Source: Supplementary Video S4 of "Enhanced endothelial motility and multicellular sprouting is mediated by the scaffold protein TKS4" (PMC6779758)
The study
The authors silence the gene for the scaffold protein Tks4, known to organise the cytoskeleton of podosomes and lamellipodia in transformed cells, in primary human endothelial cells. They use time-lapse microscopy and cell tracking to test what Tks4 does in cell movement and sprouting in different culture environments.

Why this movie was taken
It is the 3D motility test. Human umbilical vein endothelial cells (HUVEC) were suspended inside 1.7 mg/ml collagen I gel, in medium with added bFGF, VEGF, PMA and ascorbic acid. Two parallel cultures are shown side by side: left, cells transfected with a control siRNA (label control-si); right, cells transfected with Tks4-specific siRNA (label Tks4-si). Phase contrast, 10x objective, no fluorescent marker, so grey levels do not report any protein. Images were taken every 10 min according to the Methods; the printed clock runs from 0 h to 24 h. Scale bar 100 µm.

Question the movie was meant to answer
How do endothelial cells move and arrange themselves within a 3D collagen gel over a day, and does silencing Tks4 make any difference?

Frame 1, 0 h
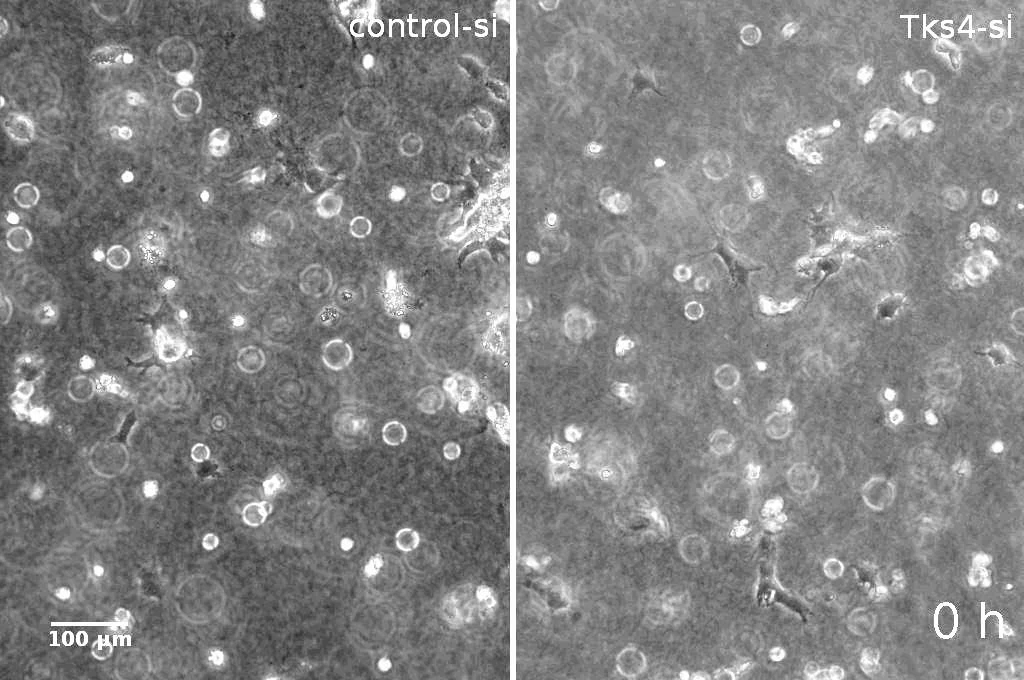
Endothelial cells from umbilical vein are suspended in a fibrillar collagen I gel, so they have matrix on every side. In other 3D cultures, such cells grip collagen mainly through β1 integrins such as α2β1, pull on fibres with actomyosin, and clear a path with membrane-bound proteases such as MT1-MMP. VEGF, bFGF and PMA, a protein kinase C activator, push them toward this invasive, sprouting behaviour. Tks4 is a Src-substrate scaffold that helps assemble podosomes and lamellipodia in transformed cells. The experiment asks whether endothelial cells need it to move and join together in 3D.

At clock 0 h most cells in both cultures are still round and single, with few adhesions strong enough to spread them. Many appear as rings because they lie above or below the focal plane. Some small, very bright or granular bodies may be dying cells or debris, which phase contrast alone cannot settle. A minority have already engaged the matrix: control clusters send out pointed protrusions, and Tks4-si cells include stellate, elongated and branched forms. The cells therefore probably had some time in the gel before recording began. Silenced cells can evidently still protrude, though the remaining Tks4 level is not visible and one frame says nothing about motility.

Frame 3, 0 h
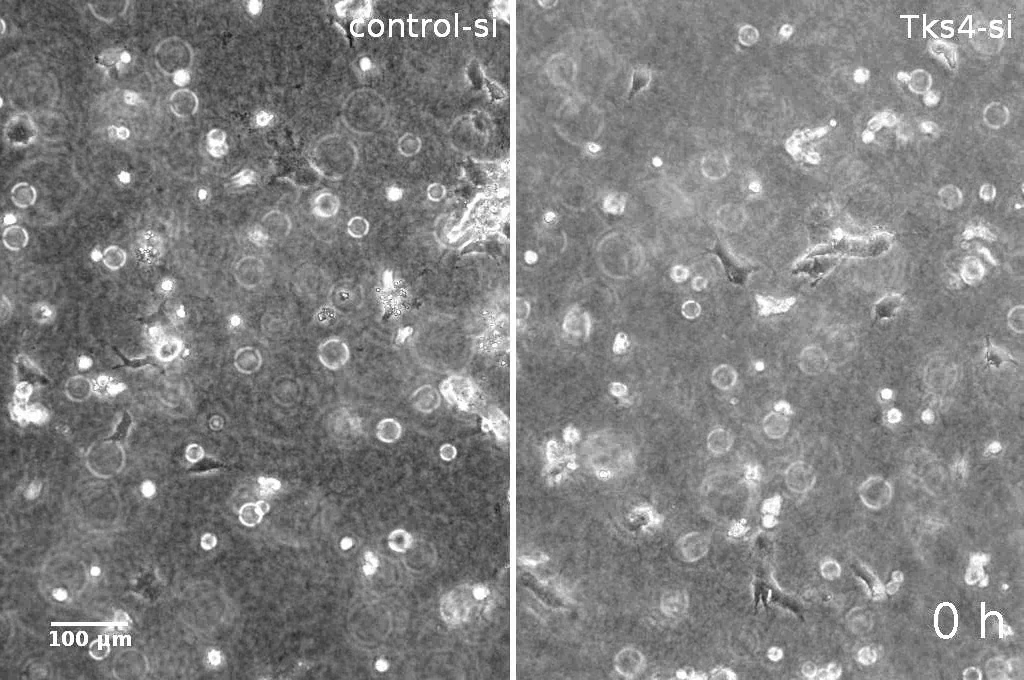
The cells that have already gripped the collagen are remodelling their protrusions within the first hour, while most round cells stay where they are. In the control culture, a short, compact cell beside a round neighbour stretches into a spindle with tapered ends, and a process reaching from a nearby cluster looks longer and more distinct. In the Tks4-si culture, a stellate cell pulls in its thin arms and becomes compact, the central group draws in its fine projections into a smoother, elongated body, and a ragged cell near the branched one straightens into a spindle.

Such turnover probably reflects actin-driven extension, trial adhesion to fibres and actomyosin retraction where grip fails. Spindle formation in both cultures shows that silenced cells can still polarise; the retractions are too few to assign to Tks4 loss. The round cells' small, shared displacement fits gel or stage drift, so it does not indicate migration.

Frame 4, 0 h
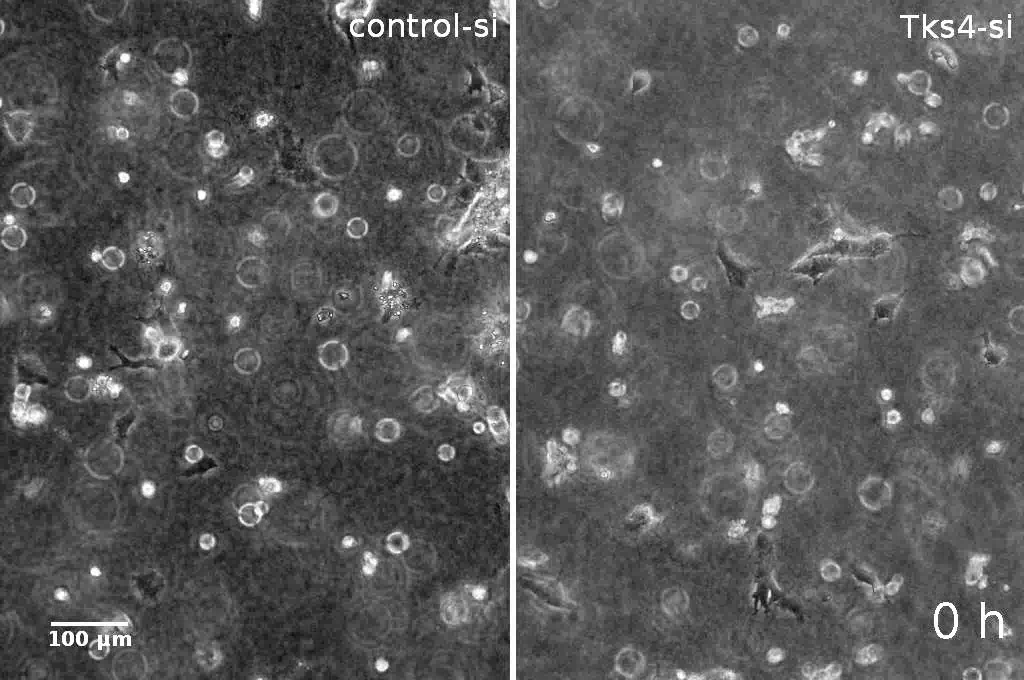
Engaged cells in both cultures keep probing the collagen, extending some arms and withdrawing others, with little net travel. Among control cells, the large cluster beside the border between the cultures puts out thin, pointed processes into the gel, while the chain below it loosens into more distinct, rounded bodies. That loosening could mean weaker cell-cell contact, or simply cells shifting in depth. A round control cell at the far edge becomes angular, whereas a ragged one near the scale bar draws in its arms.

Silenced cells do the same: the central group, smooth-ended before, now sends a fine process from one tip, while two small spiky cells to its side become more compact. This regrowth argues against reading the earlier retraction as a lasting defect. Extension probably follows actin assembly at the tip, and retraction follows contraction where adhesion to fibres is weak. Most round cells remain unspread in both cultures, so no Tks4-dependent difference in motility is evident yet.

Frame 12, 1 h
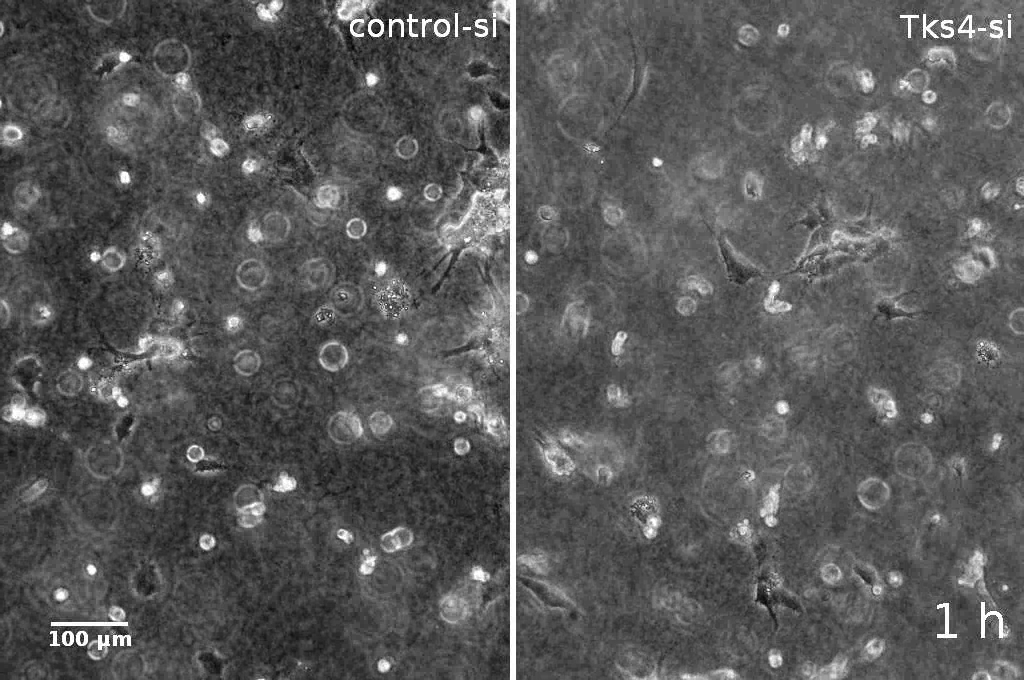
Engaged cells in both cultures are moving from tentative probing to longer extensions into the collagen, while most round cells stay unspread. In the control culture, the large cluster at the border lengthens several straight processes that fan into the gel, and the group below it sends out one of its own. The rounded cell in the left-hand cluster flattens and elongates, with fine branches around it. One round control cell becomes, within about 20 minutes, a tight doublet of two smaller discs, which may be cytokinesis, though a second cell coming into focus could look similar.

Silenced cells extend too. A compact cell near the upper edge stretches into a thin, curved spindle about 120 µm long, and the central group sprouts several spikes. The spindle beside that group sends out a fine thread that reaches it, so the two begin to look joined. A small spiky neighbour first lets go completely: it rounds up, appears as a doublet in one frame, then flattens within 10 minutes and grows long arms. This could be a quick division with the daughters overlapping, or rounding and constriction without division. Another stellate cell becomes rounded and granular. Firmer adhesion probably stabilises the longer arms. Protrusion clearly survives Tks4 silencing, but little net travel has occurred, so motility cannot yet be compared.

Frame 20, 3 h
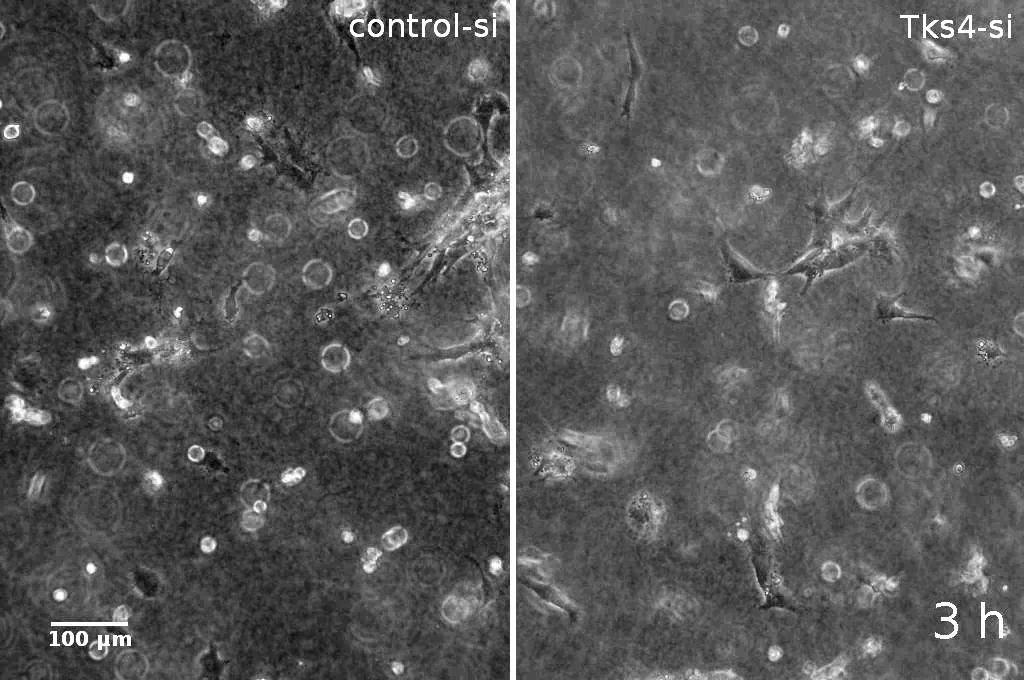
Endothelial cells in both cultures are shifting from isolated probing to directed, multicellular extension. In the control culture, the large border cluster lengthens its short spikes into thick, roughly parallel strands that reach the granular body beside it, while the cluster's compact mass spreads into an elongated, streaked sheet. The group below sends a long, thin process the same way. This looks like early sprouting, probably with leading cells pulling and aligning collagen along the strands, though the fibres are not resolved. Extension is not uniform: the left-hand cluster grew dark arms midway, then largely withdrew them. A small round control cell stretches into a short spindle, so some unspread cells are still being recruited.

Among silenced cells, the thread between the spindle and the central group is lost for a few frames, then re-forms and thickens into a continuous bridge by about 2.5 h, although phase contrast cannot prove a junction. The first contact was therefore weak, and the second probably gained adhesion and tension. The branched cell below also lengthens into a narrower body, in line with an elongated neighbour. Elongation and association therefore persist after Tks4 silencing. The more conspicuous control outgrowth comes from an initially larger cluster, so it does not establish a Tks4 effect.

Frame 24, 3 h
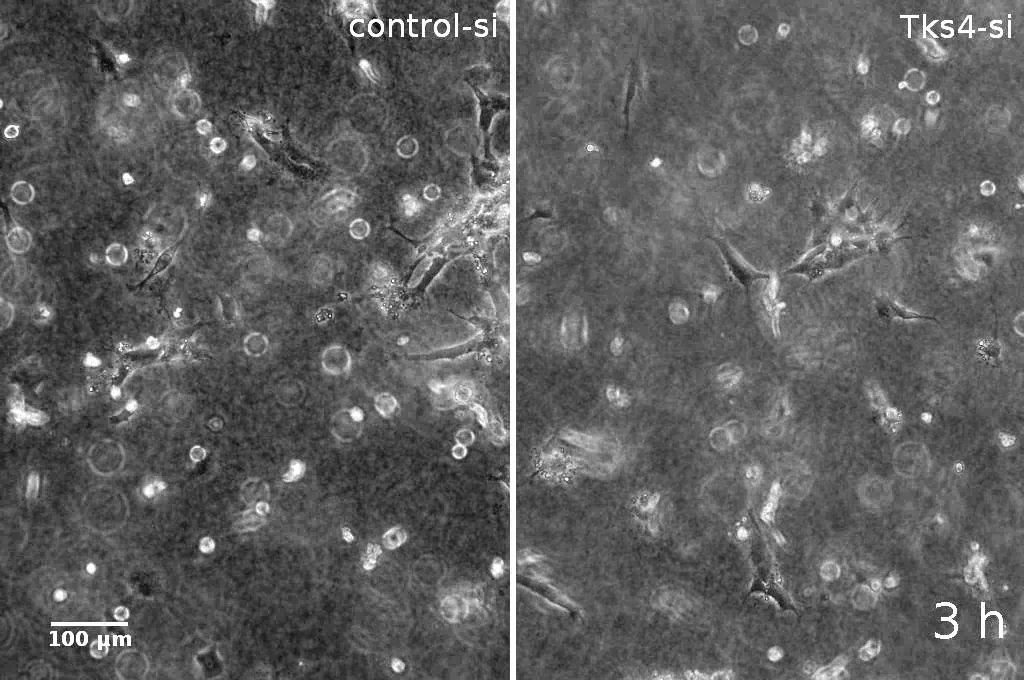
Engaged control cells are consolidating their protrusions, so a few dominant axes replace many trial arms. The ragged cell in the upper part of the control culture loses most of its side spikes and becomes a smoother, elongated body. The short spindle near the left-hand cluster steadily lengthens and tapers at both ends. This probably reflects firmer grip at the poles while actomyosin withdraws weakly attached side arms. The border cluster's strands resolve into more distinct elongated cells, and a thin new process grows from its flank, so the outgrowth is still branching. Slow focal drift may sharpen some of these outlines, and it probably explains the fading of several rings and a short control cell.

Silenced cells keep their apparent central bridge and fine spikes. The foot of the branched cell below reshapes repeatedly, extending sideways before becoming broader, while a granular neighbour becomes more compact. Protrusion turnover thus continues without Tks4 being restored, and little cell-body travel is visible in either culture.

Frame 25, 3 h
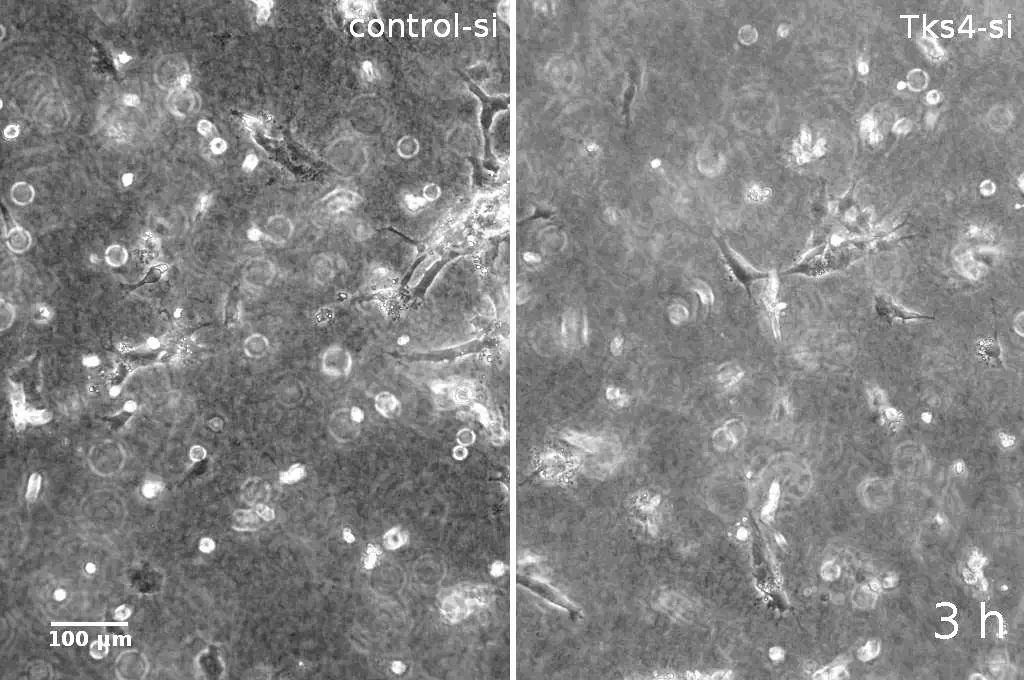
Endothelial cells are still producing new protrusions, but dominant arms are proving reversible. In the control culture, the dark cell beside a round one, which had been a spindle earlier and then shortened, lengthens a tapered arm in a new direction, so it is repolarising. The border cluster sends a thin process from its granular tip toward two small granular bodies, and its parallel cells stay extended. A round control cell nearby becomes angular, perhaps starting to grip the matrix. The short spindle near the left-hand cluster, however, loses its upper arm and gathers its body into a rounded form with one tail, so the consolidation I described there was not lasting.

Silenced cells show the same mix: the branched cell draws in its broad foot, leaving a narrower body with small spikes, while a compact granular cell keeps its fine arm. The central bridge persists. Actomyosin contraction probably outpaces adhesion where arms retract. Neither culture shows substantial cell-body travel.

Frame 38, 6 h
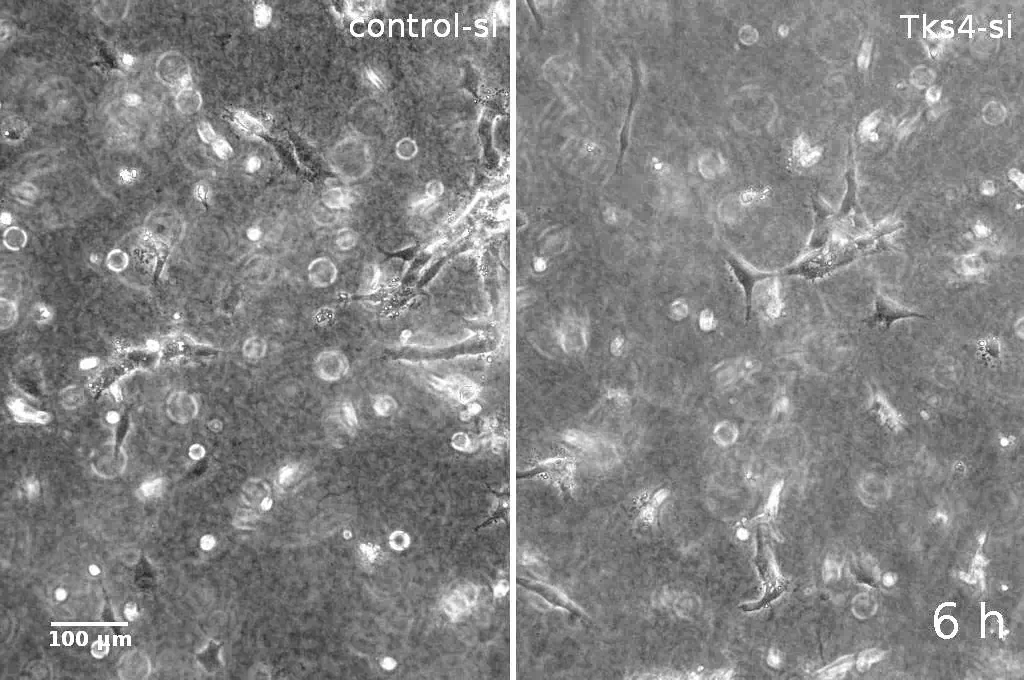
Endothelial cells in both cultures are building longer multicellular extensions, while single cells still switch polarity within hours. In the control culture, the left-hand cluster becomes a more continuous cord and sends an arm toward a round neighbour, reaching its outline in this projection, then shortens slightly. Below it, a compact cell stretches into a spindle pointing away from the cluster. The short spindle that had rounded up re-extends to roughly 125 µm, turns three-armed, then contracts along a new axis. Its earlier retraction was therefore part of a cycle, probably of actin-driven extension and actomyosin release as it tests different fibres.

Silenced cells sprout too: the central group raises a long process with a broad base, its bridging cell gains a third arm, and the thin spindle near the upper edge grows from about 90 to 160 µm in visible length, though focus may contribute. Sprout-like extension thus does not visibly require normal Tks4 expression, although residual protein is possible and rates cannot be compared by eye.

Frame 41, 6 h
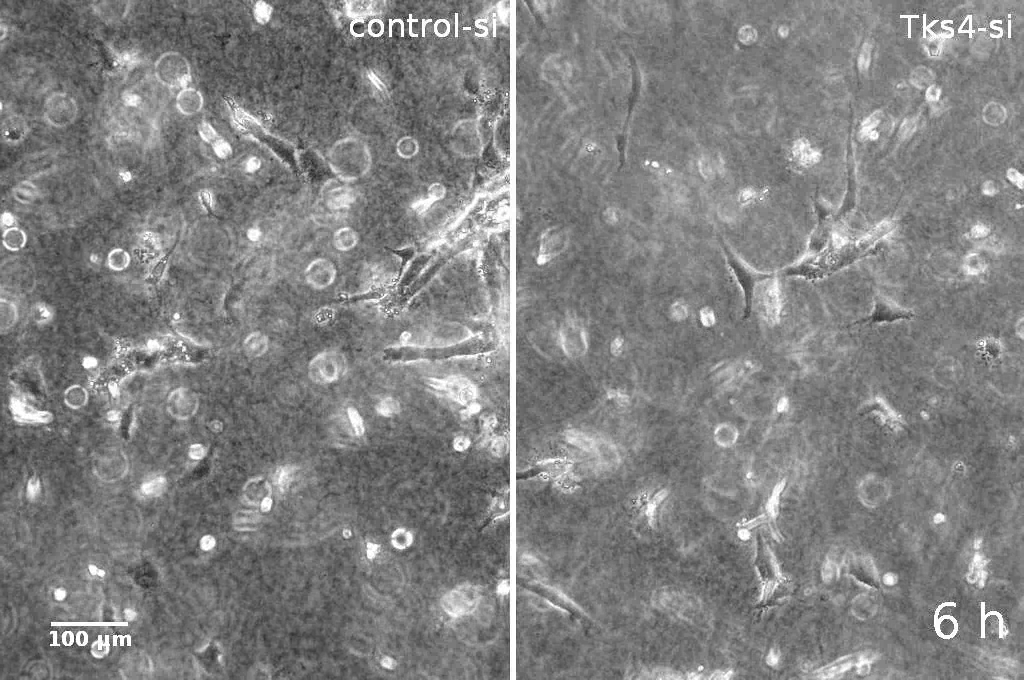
Silenced cells are lengthening a sprout-like extension while several control arms are being pulled in. The process rising from the central Tks4-si group grows thinner and reaches toward a body near the upper edge, as its base narrows. This looks like tip advance drawing on the base, probably actin-driven at the front with microtubules supporting the shaft, though some of the length may come from entering focus. The bridge below holds, so the group extends without losing its apparent connection. The branched silenced cell draws in its hooked foot, and the small stellate cell shortens one arm while extending a fine one opposite.

In the control culture, the left-hand cluster finishes withdrawing its pointed arm from the round neighbour, so that approach produced no lasting contact, and then raises a thin process from its upper side. The spindle below it shortens. The lone cell above the cluster, which had just contracted from its three-armed form, replaces its downward tail with a long upward arm within about half an hour. It has therefore switched polarity again without moving its body far. Protrusion remains reversible in both cultures.

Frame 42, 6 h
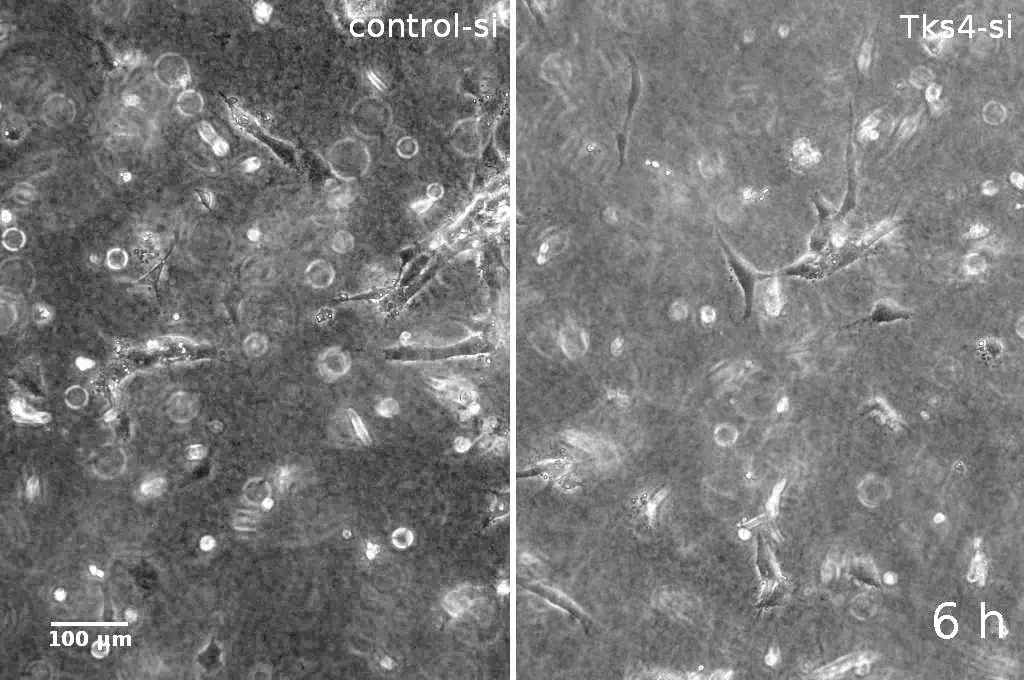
Engaged control cells are trading trial spikes for smoother, polarised bodies, with little cell-body travel. The left-hand cluster draws its thin upper process back into a continuous margin, and its blunt end lengthens slightly, leaving a straighter cord. The border cluster pulls its pointed flank process into a compact knob but keeps its leading arm, so only the side branch is lost. The upper elongated body extends a tapered tip along the outline of a round neighbour, though overlap in depth could mimic contact. Actomyosin is probably clearing weakly attached arms while better-gripped poles persist. The three-armed cell does the opposite and splits into several fine, crossing arms.

Silenced cells prune too: the small stellate cell loses its upward arm and settles into a compact body with opposed tips. The central group keeps its bridge and long rising process, which advances little now. A faint curved control cell fades while new rings appear, probably focal drift. Selective retraction evidently survives Tks4 silencing.

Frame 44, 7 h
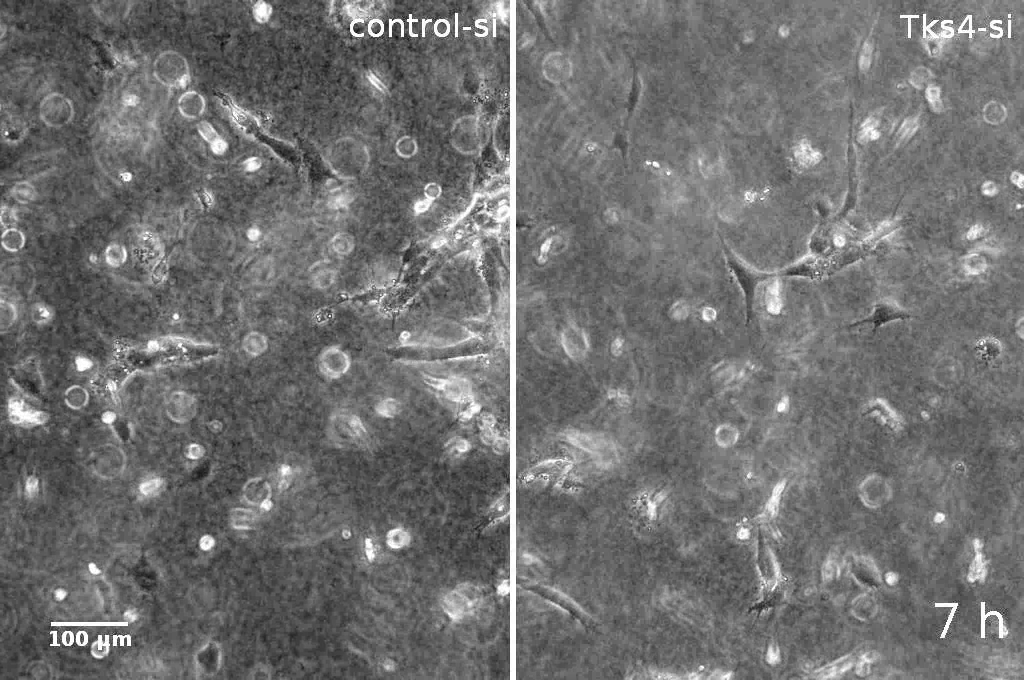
A lone control cell gives up its grip on the collagen while the sprout-like extension of the silenced group advances again. The three-armed control cell first gathers its crossing arms onto one axis, then contracts into a small oval body with a thin tail. That order suggests actomyosin contraction after side adhesions let go, with one attachment lasting longest; it has done this before, so it need not be dying. The left-hand cluster keeps its cord, and the compact cell below it stays short. The border cluster holds its leading arm.

In the central Tks4-si group, the rising process now continues as a fine thread to the body near the upper edge, so its earlier pause was temporary, though a focal shift may reveal part of it. The adjoining stub rounds up and the bridge persists, consistent with one dominant arm. The small stellate cell spreads several short points again, while the upper spindle draws in its lower tail. Silenced cells thus still both extend and retract.

